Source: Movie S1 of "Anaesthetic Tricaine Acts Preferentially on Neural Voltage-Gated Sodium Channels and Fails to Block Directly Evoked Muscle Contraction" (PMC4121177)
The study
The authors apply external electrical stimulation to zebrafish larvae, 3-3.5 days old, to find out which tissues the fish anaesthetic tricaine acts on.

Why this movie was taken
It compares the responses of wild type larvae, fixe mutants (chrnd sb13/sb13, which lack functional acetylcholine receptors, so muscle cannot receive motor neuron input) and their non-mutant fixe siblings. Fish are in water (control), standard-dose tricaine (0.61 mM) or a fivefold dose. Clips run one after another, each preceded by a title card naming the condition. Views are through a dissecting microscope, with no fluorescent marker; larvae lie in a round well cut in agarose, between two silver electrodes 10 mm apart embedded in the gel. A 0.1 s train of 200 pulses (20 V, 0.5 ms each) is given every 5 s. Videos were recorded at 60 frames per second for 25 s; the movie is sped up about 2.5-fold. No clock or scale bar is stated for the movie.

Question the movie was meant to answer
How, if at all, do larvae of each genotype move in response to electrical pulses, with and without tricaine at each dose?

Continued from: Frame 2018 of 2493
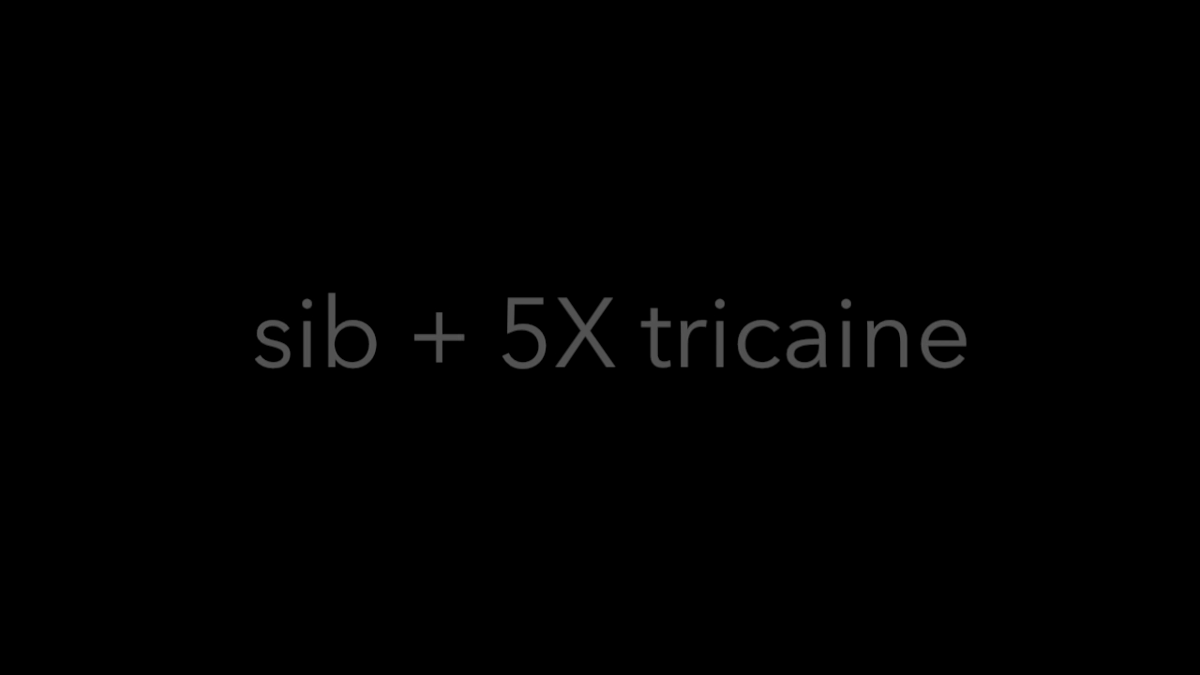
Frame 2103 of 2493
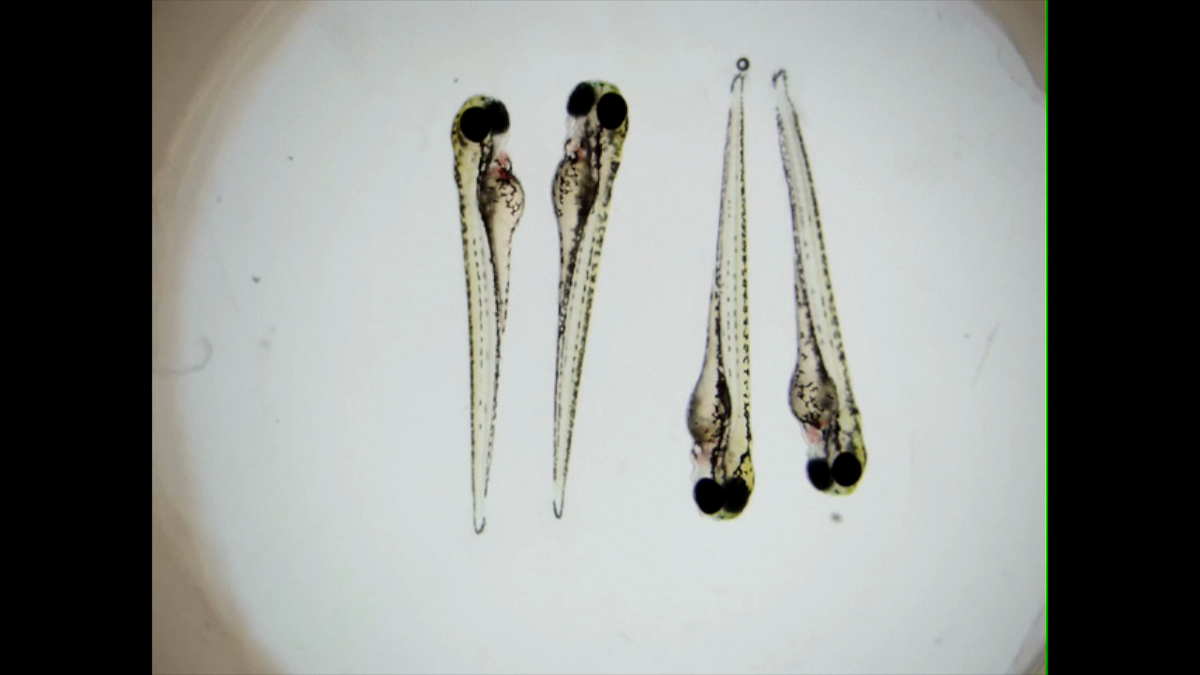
The siblings in fivefold tricaine are at rest, their trunk muscle relaxed even though working acetylcholine receptors could still relay a motor command. All four hold the same position, roll and tail line over the 20 or so frames in which they are visible. That is well short of the estimated interval between trains, so this is a baseline and says nothing yet about the response to the field. Resting stillness alone is not proof of the drug's action, because the siblings in what was probably plain water also began motionless.

The trunks are nearly straight and lie roughly parallel, two with heads reversed, much as in the mutant clip at this dose, so the field should meet their fibres at similar angles. All four lie rolled obliquely, showing both eyes, so a dorsal arch like that of treated wild type should still be partly visible if their muscle contracts.

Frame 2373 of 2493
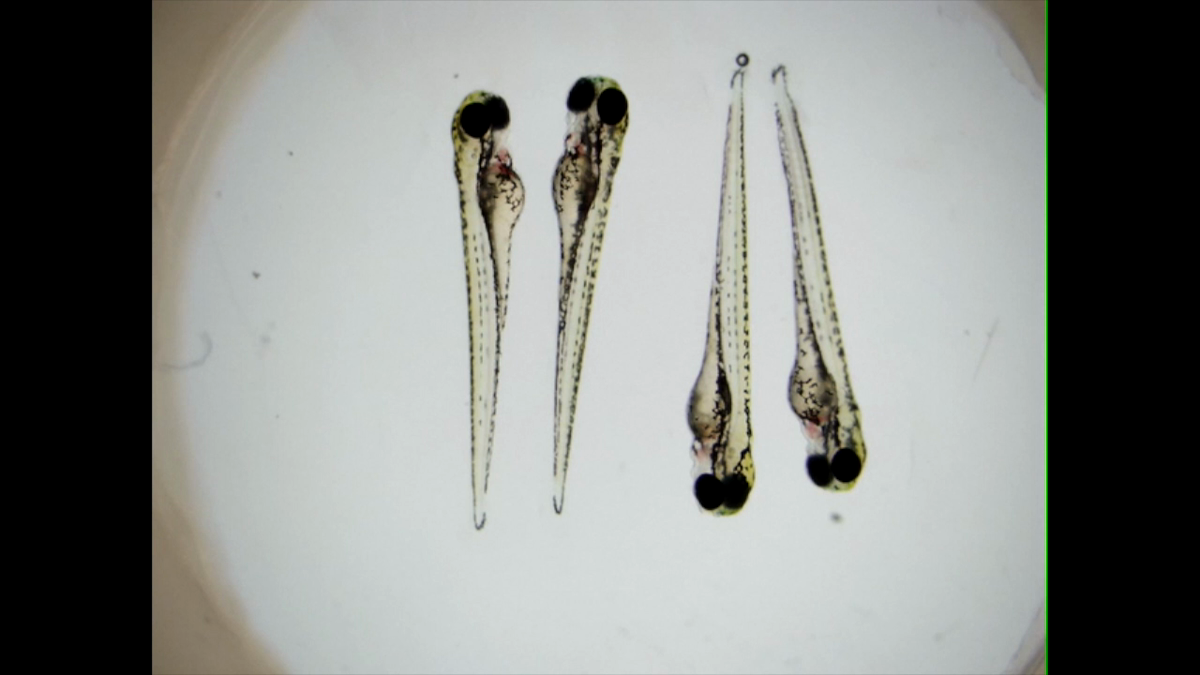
The trunk muscle of the siblings in fivefold tricaine answers the field only faintly, although it has working acetylcholine receptors and developed with nerve input. Four small movements come near frames 2136, 2198, 2261 and 2323, on the schedule of the trains. They are clearest in the two larvae with reversed heads: one trunk bows toward the back by at most about 0.3% of body length, its neighbour pivots slightly, and the other pair barely stirs. A jolt shared by all larvae near 2146-2161 is movement of the view. No larva swims, rolls or gains a lasting displacement.

Wild type at the standard dose bowed roughly ten times further or more, so the extra drug has largely suppressed the response without quite abolishing it. Low excitability of mutant muscle cannot be the whole reason for the faint movement at this dose, since siblings are nearly as quiet. More complete block of the fibres' sodium channels is the simplest explanation, but loss of surviving motor axons could contribute in siblings.

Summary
In zebrafish larvae, spinal motor neurons release acetylcholine onto trunk muscle, whose receptors depolarise the fibres and trigger contraction. A field can enter this chain at sensory or central neurons, motor axons, or the muscle membrane. Every clip shows movements about 60 frames apart, matching one train every 5 s. Siblings, probably in plain water, answered each train with a burst of swimming, bodies bending and travelling (frames 351, 411, 471, 536). Fixe mutants without drug did not travel, but their trunks bowed toward the back with each train, by about 3-5% of body length, and relaxed within about a second (frames 701, 761, 823, 888). Wild type in tricaine did the same without swimming (frames 1041, 1101, 1166, 1226, 1286). Mutants in tricaine bowed on schedule but more weakly, by about 0.3-1% (frames 1416, 1481, 1543, 1606). At the fivefold dose, mutants moved by 0.1% or less and siblings by at most about 0.3%, still on schedule. Tricaine at the standard dose therefore removes nerve-driven swimming while muscle can still be excited directly, and a higher dose strongly suppresses the muscle response, most simply through sodium channel block.

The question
Yes, for most conditions. Siblings without drug swam after each train (frames 351-571); mutants twitched in place (frames 701-911), so swimming needs nerve input but contraction does not. Wild type in standard tricaine twitched without swimming (frames 1041-1291). Mutants in the same drug also twitched (frames 1416-1621), which excludes motor axons and shows that the field excites muscle directly despite the drug. In fivefold tricaine only a faint pulse-locked remnant was left in mutants (frames 1826, 1888, 1951) and siblings (frames 2136, 2198, 2261, 2323). The weak points are that there are four larvae per clip, train times are inferred from the regular spacing, and the fivefold movements are close to the limit of detection. Bend size depends on roll and field, so comparisons between clips are approximate.

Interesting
First, the larvae take turns. In the mutant clips, those with heads one way bow most at every other train and the reversed ones at the trains between; treated wild type show a partial version. The field's polarity probably alternates and muscle responds better to one direction along the body. I am confident of the alternation in mutants, less of its cause. Recording the pulses and turning one larva through 180 degrees would test it.

Second, the bow is toward the back even in mutants, so it cannot be a motor pattern. Left and right muscle probably shorten together, with dorsal fibres dominating. Muscle calcium imaging from the side and above would test this.

Third, mutants in standard tricaine bowed several times less than mutants without drug, while treated wild type bowed about as much as undrugged mutants. Either tricaine partly depresses muscle, or wild type twitches have an axonal part, or the preparations differ. Confidence is low. Force could be measured in the same larvae before, during and after the drug, with and without alpha-bungarotoxin.

Fourth, the blood-tinted heart region keeps changing from frame to frame at the fivefold dose, more clearly in mutants than in siblings, so hearts probably still beat. At a standard dose others found only a marginal effect on heart rate (PMC8996001). Faster filming across doses would give rates.

